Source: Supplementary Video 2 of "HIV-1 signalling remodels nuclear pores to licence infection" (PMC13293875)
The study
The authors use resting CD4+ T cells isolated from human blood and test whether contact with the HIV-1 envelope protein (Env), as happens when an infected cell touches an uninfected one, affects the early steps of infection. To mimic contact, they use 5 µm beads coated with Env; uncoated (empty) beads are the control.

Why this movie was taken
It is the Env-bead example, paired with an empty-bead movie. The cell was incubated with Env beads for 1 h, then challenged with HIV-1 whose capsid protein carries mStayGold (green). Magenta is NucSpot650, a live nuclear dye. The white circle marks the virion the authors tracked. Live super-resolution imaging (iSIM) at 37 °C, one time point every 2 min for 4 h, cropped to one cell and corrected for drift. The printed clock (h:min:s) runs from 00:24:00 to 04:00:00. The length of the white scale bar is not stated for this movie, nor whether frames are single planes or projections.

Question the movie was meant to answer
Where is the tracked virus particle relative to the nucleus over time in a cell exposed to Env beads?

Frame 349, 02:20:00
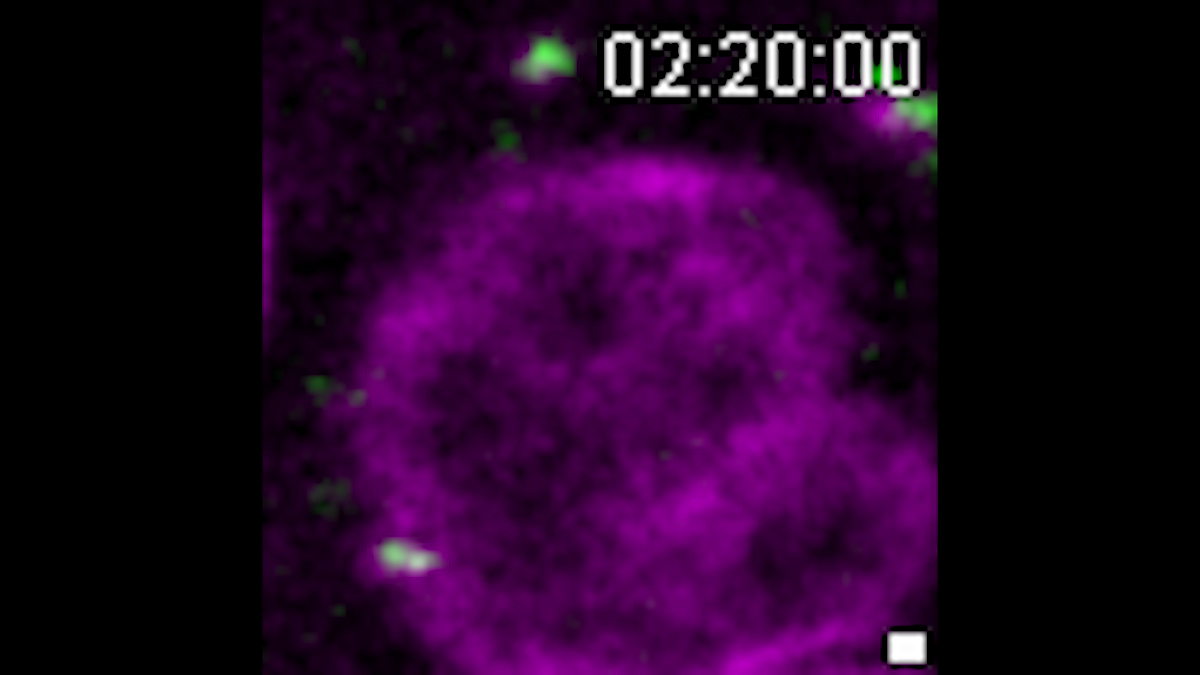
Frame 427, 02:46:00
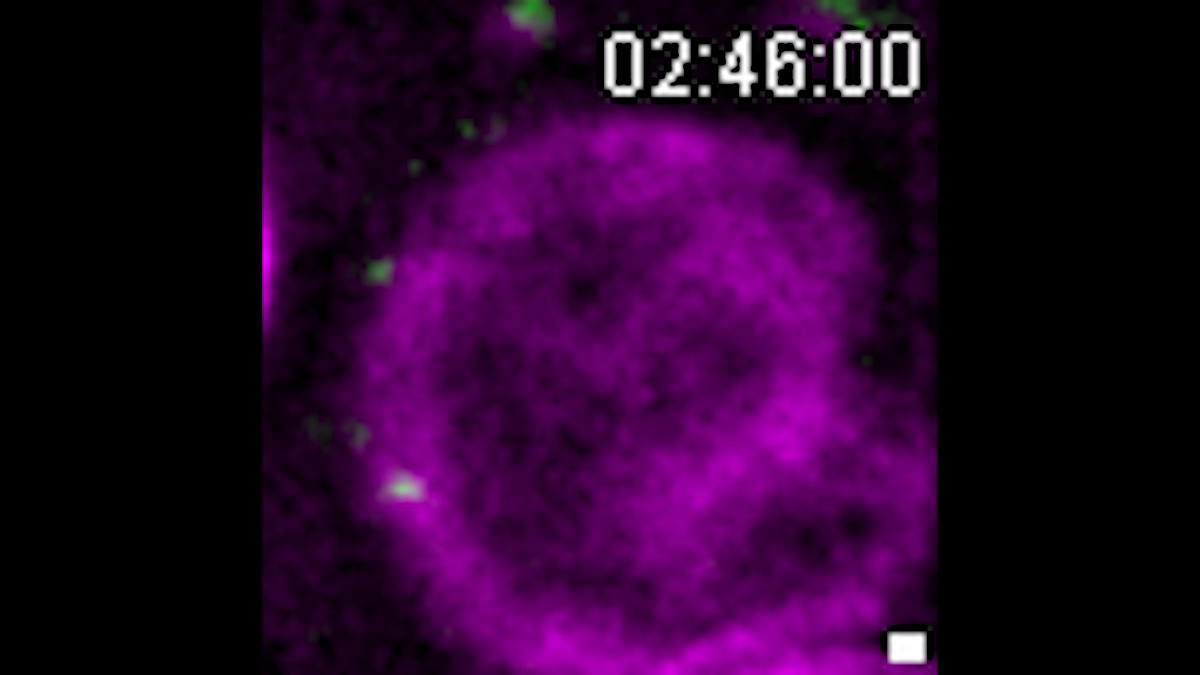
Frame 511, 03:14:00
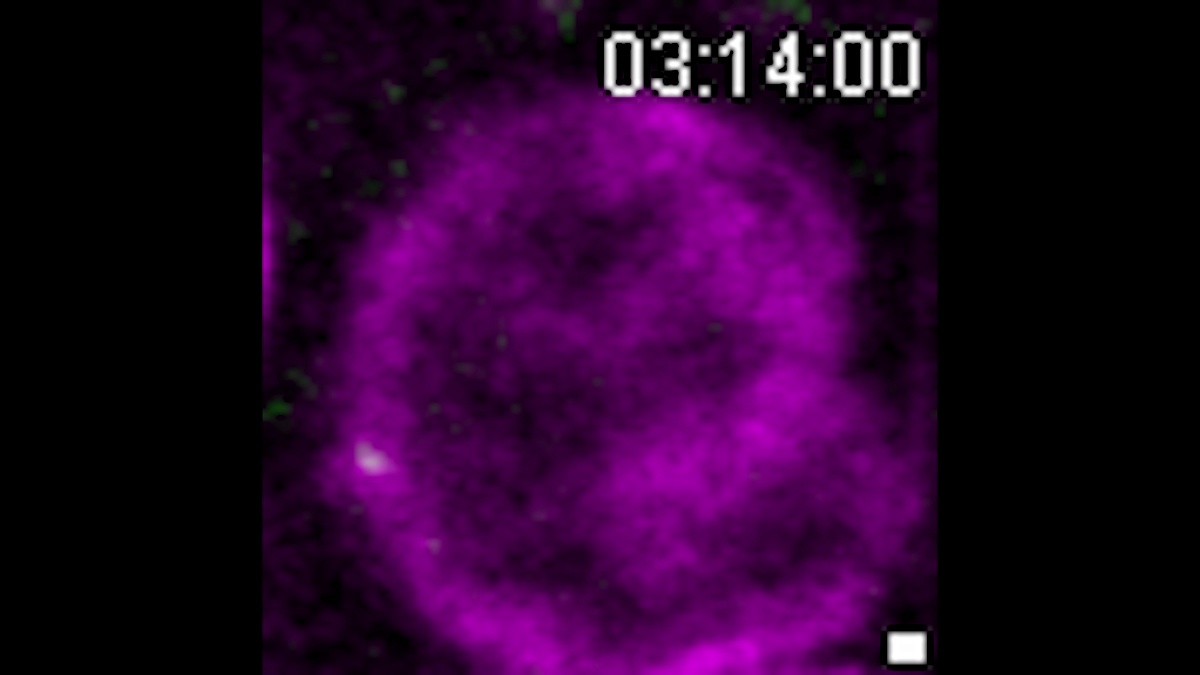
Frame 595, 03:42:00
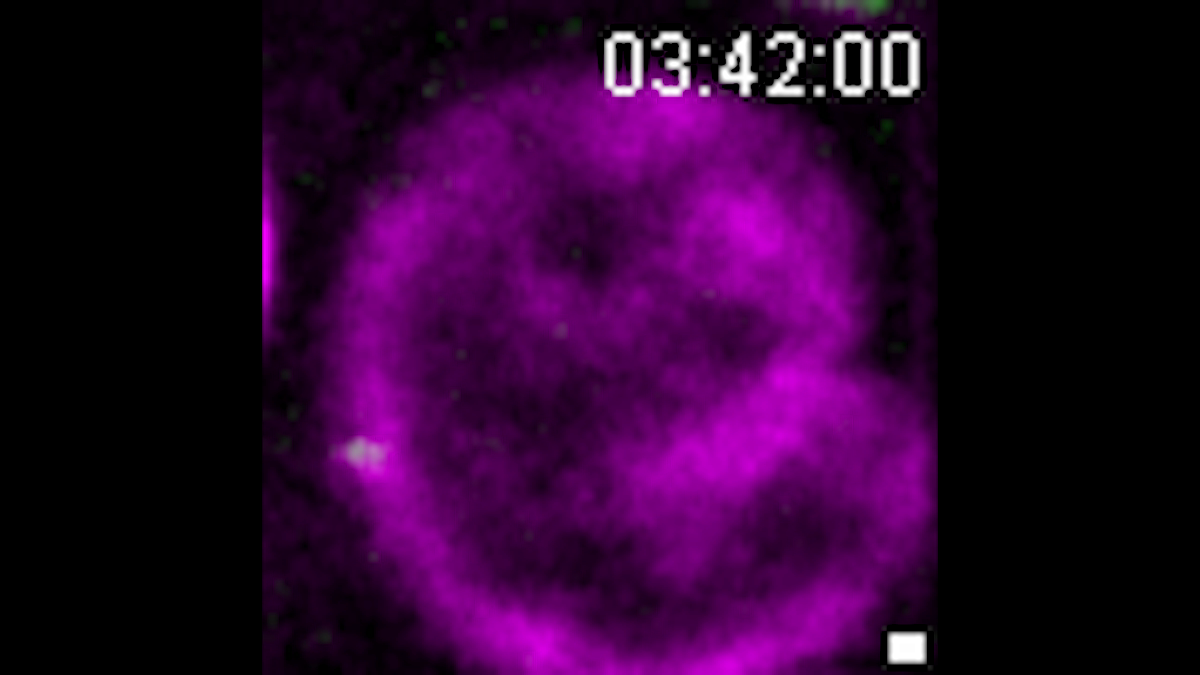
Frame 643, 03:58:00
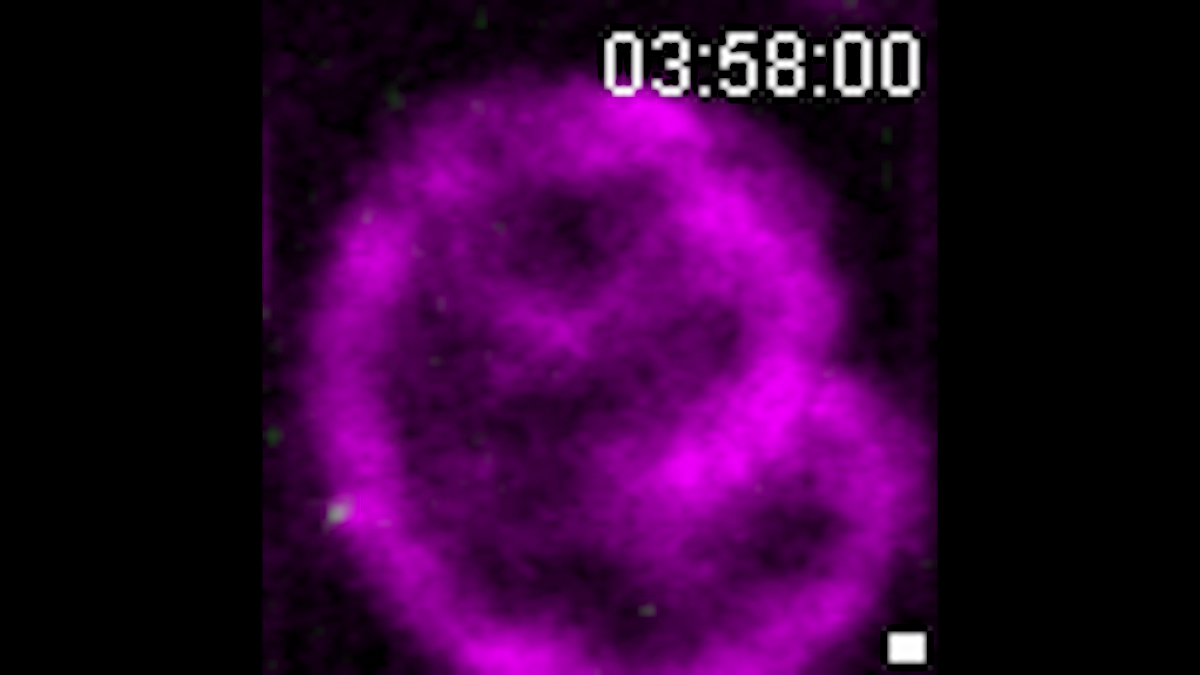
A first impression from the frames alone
The capsid steps into the nuclear rim, moves with it for over an hour, then backs out without import. Seen: until 02:12 the particle is centred on or near the outer NucSpot650 edge. By 02:14 it lies about its own width inside the rim. It keeps that depth while the nucleus moves by more than a particle width, edges outward from about 03:28, and is back on the outer edge by 03:58-04:00. Established: cores can reside at the nuclear envelope for an hour or more before import, and residence does not guarantee import. Inference: this may be reversible docking, with a core held at the envelope and then released or sliding, which is seldom followed in a single resting T cell. A virion over a tilted edge would look similar.

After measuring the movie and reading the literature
"Imported" HIV capsid stays at nuclear edge
In one cell, a virus particle that the paper describes as entering the nucleus stays within the nucleus's bright outer layer, moves roughly with it for about 80 minutes, then shifts back to the outer edge in the last 12 minutes; without depth views or a pore marker the movie cannot show whether it ever crossed the envelope.

HIV-1 must carry its capsid across the nuclear envelope before it can integrate. This movie is the authors' example of success after Env-bead contact: docking at 54 min, 'clear nuclear import at 2 h 24 min'. The first reader saw the particle enter the rim, ride with it, and back out. The deciding tests, z-stacks, a pore marker and a fusion reporter, are not in the movie, so what follows concerns position in one particle of one cell.

The movements are there. For most of the period before 2:10 the particle sat 7-8 display px outside the half-maximum nuclear edge. It stepped in at 2:10-2:14, lay 16-33 px inside until 3:46, and was back within 5 px of the edge in 5 of the last 7 time points, against 1 of 47 before. That late drop is more extreme than all 48 circular shifts of the trace. Nuclear dye at the particle rose from about 0.25 of the rim peak to about 1.0. In 0 of 47 points was it deeper than the rim's brightest line.

It moved roughly with the nucleus from 2:24 to 3:46, though not perfectly: residuals reached 25 px at 3:00 and 3:22 with another reference. At 3:50, 3:54, 3:58 and 4:00 it slipped 22-42 px, more than all or all but one of about 31 nuclear patches. The exit is partial: the particle ended on the edge, with dye ratio 0.65-1.19.

What this means is not settled. I favour retention at the rim with late loosening (about 50%). True import with peripheral tethering (25%) is strong: the authors tracked in 3D, and their imported Env-bead particles mostly lie only 0.2-0.4 um from the rim. A particle over a tilted rim (18%) also remains: the edge broadened while depth was greatest (r = 0.46), though not at the step, and dimmer frames read as deeper in the empty-bead movie. That movie has no inside phase, so it cannot show an exit: 0 of 1 repeats.

The kind of event is known. In HeLa cells 10 of 23 complexes that stayed over 20 min at the envelope left without import (PMC5578721). What is left is narrow: the paper's own example of import ends on the nuclear edge, and Fig. 2k stops at 3:34, before that. It questions one example, not the 49% versus 23% result. The authors' z-stacks and 3D track for 3:46-4:00 would decide it.

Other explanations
1. Genuine import just inside the envelope, as the authors state, then tethering to peripheral chromatin, with the late shift optical or local. About 25%. For: dye ratio about 1 for 80 min; manual 3D tracking and a peak-colocalisation rule; Fig. 2n puts most imported Env-bead particles only about 0.2-0.4 um from the rim; HeLa complexes stayed near the periphery after import. Against: late slip exceeds all or all but one nuclear patch at 3:50, 3:54, 3:58, 4:00.

2. Optical overlap: particle above or below a tilted rim, on the cytoplasmic side. About 18%. For: stacks at 0.5 um spacing; edge broadens 38 to 47 px, r = 0.46; dimmer frames read as deeper in the empty-bead movie (r = -0.64) and before entry here (r = -0.72). Against: edge width unchanged at the step itself; after 1:54 depth does not track brightness (r = 0.02).

3. True retrograde passage out of the nucleus or through a pore. About 5%. For: outward drop. Against: ends on the edge, dye ratio up to 0.90 at 4:00; nothing shows it crossed.

4. Display, bleed, drift or tracking artefact producing the whole pattern. About 2%. Against: checks in checks.

An unfused virion in an endosome is not excluded.

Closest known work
Nearest: PMC5578721 (opened). Live HeLa cells with POM121-mCherry: 23 of 194 complexes stayed at the envelope over 20 min, and 10 of those 23 dissociated without import within the movie; residence before import about 20 min to over 3 h; imported complexes stayed near the periphery. Same: long residence, release without import. Differs: pore marker, HeLa, A3F-YFP label. Left as new: only one example in a resting primary T cell, and that it is one the source paper presents as import.

PMC12313523 (opened): cryo-tomography, permeabilised T cells; cores docked, traversing, and CPSF6-binding-deficient cores stalled in pores. Static; no release followed.

PMC13345633 (opened by keyword): passages seen concern lenacapavir-treated capsids; nothing found on release of untreated cores.

PMC13293875 (source, opened): same particle, scored as import.

PMC6400501, PMC9600849 (search openings only): complexes at the envelope and in nuclei.

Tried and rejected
- Edge at the particle's own angle: green bleeds into the magenta display (about 0.25 of green); used flanking angles and a corrected channel.
- Frame 2:22: the white circle biases depth (+56).
- Naive permutation p: autocorrelated points; replaced by circular shifts.
- Display brightness as a fusion or uncoating readout: early peaks saturate, intensities autothresholded.
- 'Depth is just focus': partial link only.
- 'Slip is just registration error or nuclear deformation': tested with texture patches; late slip mostly beyond them, but 3:00 is nearly as extreme.
- 'It keeps constant depth': too strong; windows range 16-33 px.
- Physical distances: not given; Fig. 2k's stated 200 nm bar is implausible for a whole T-cell nucleus.
- 0:28: focus jump, particle lost.

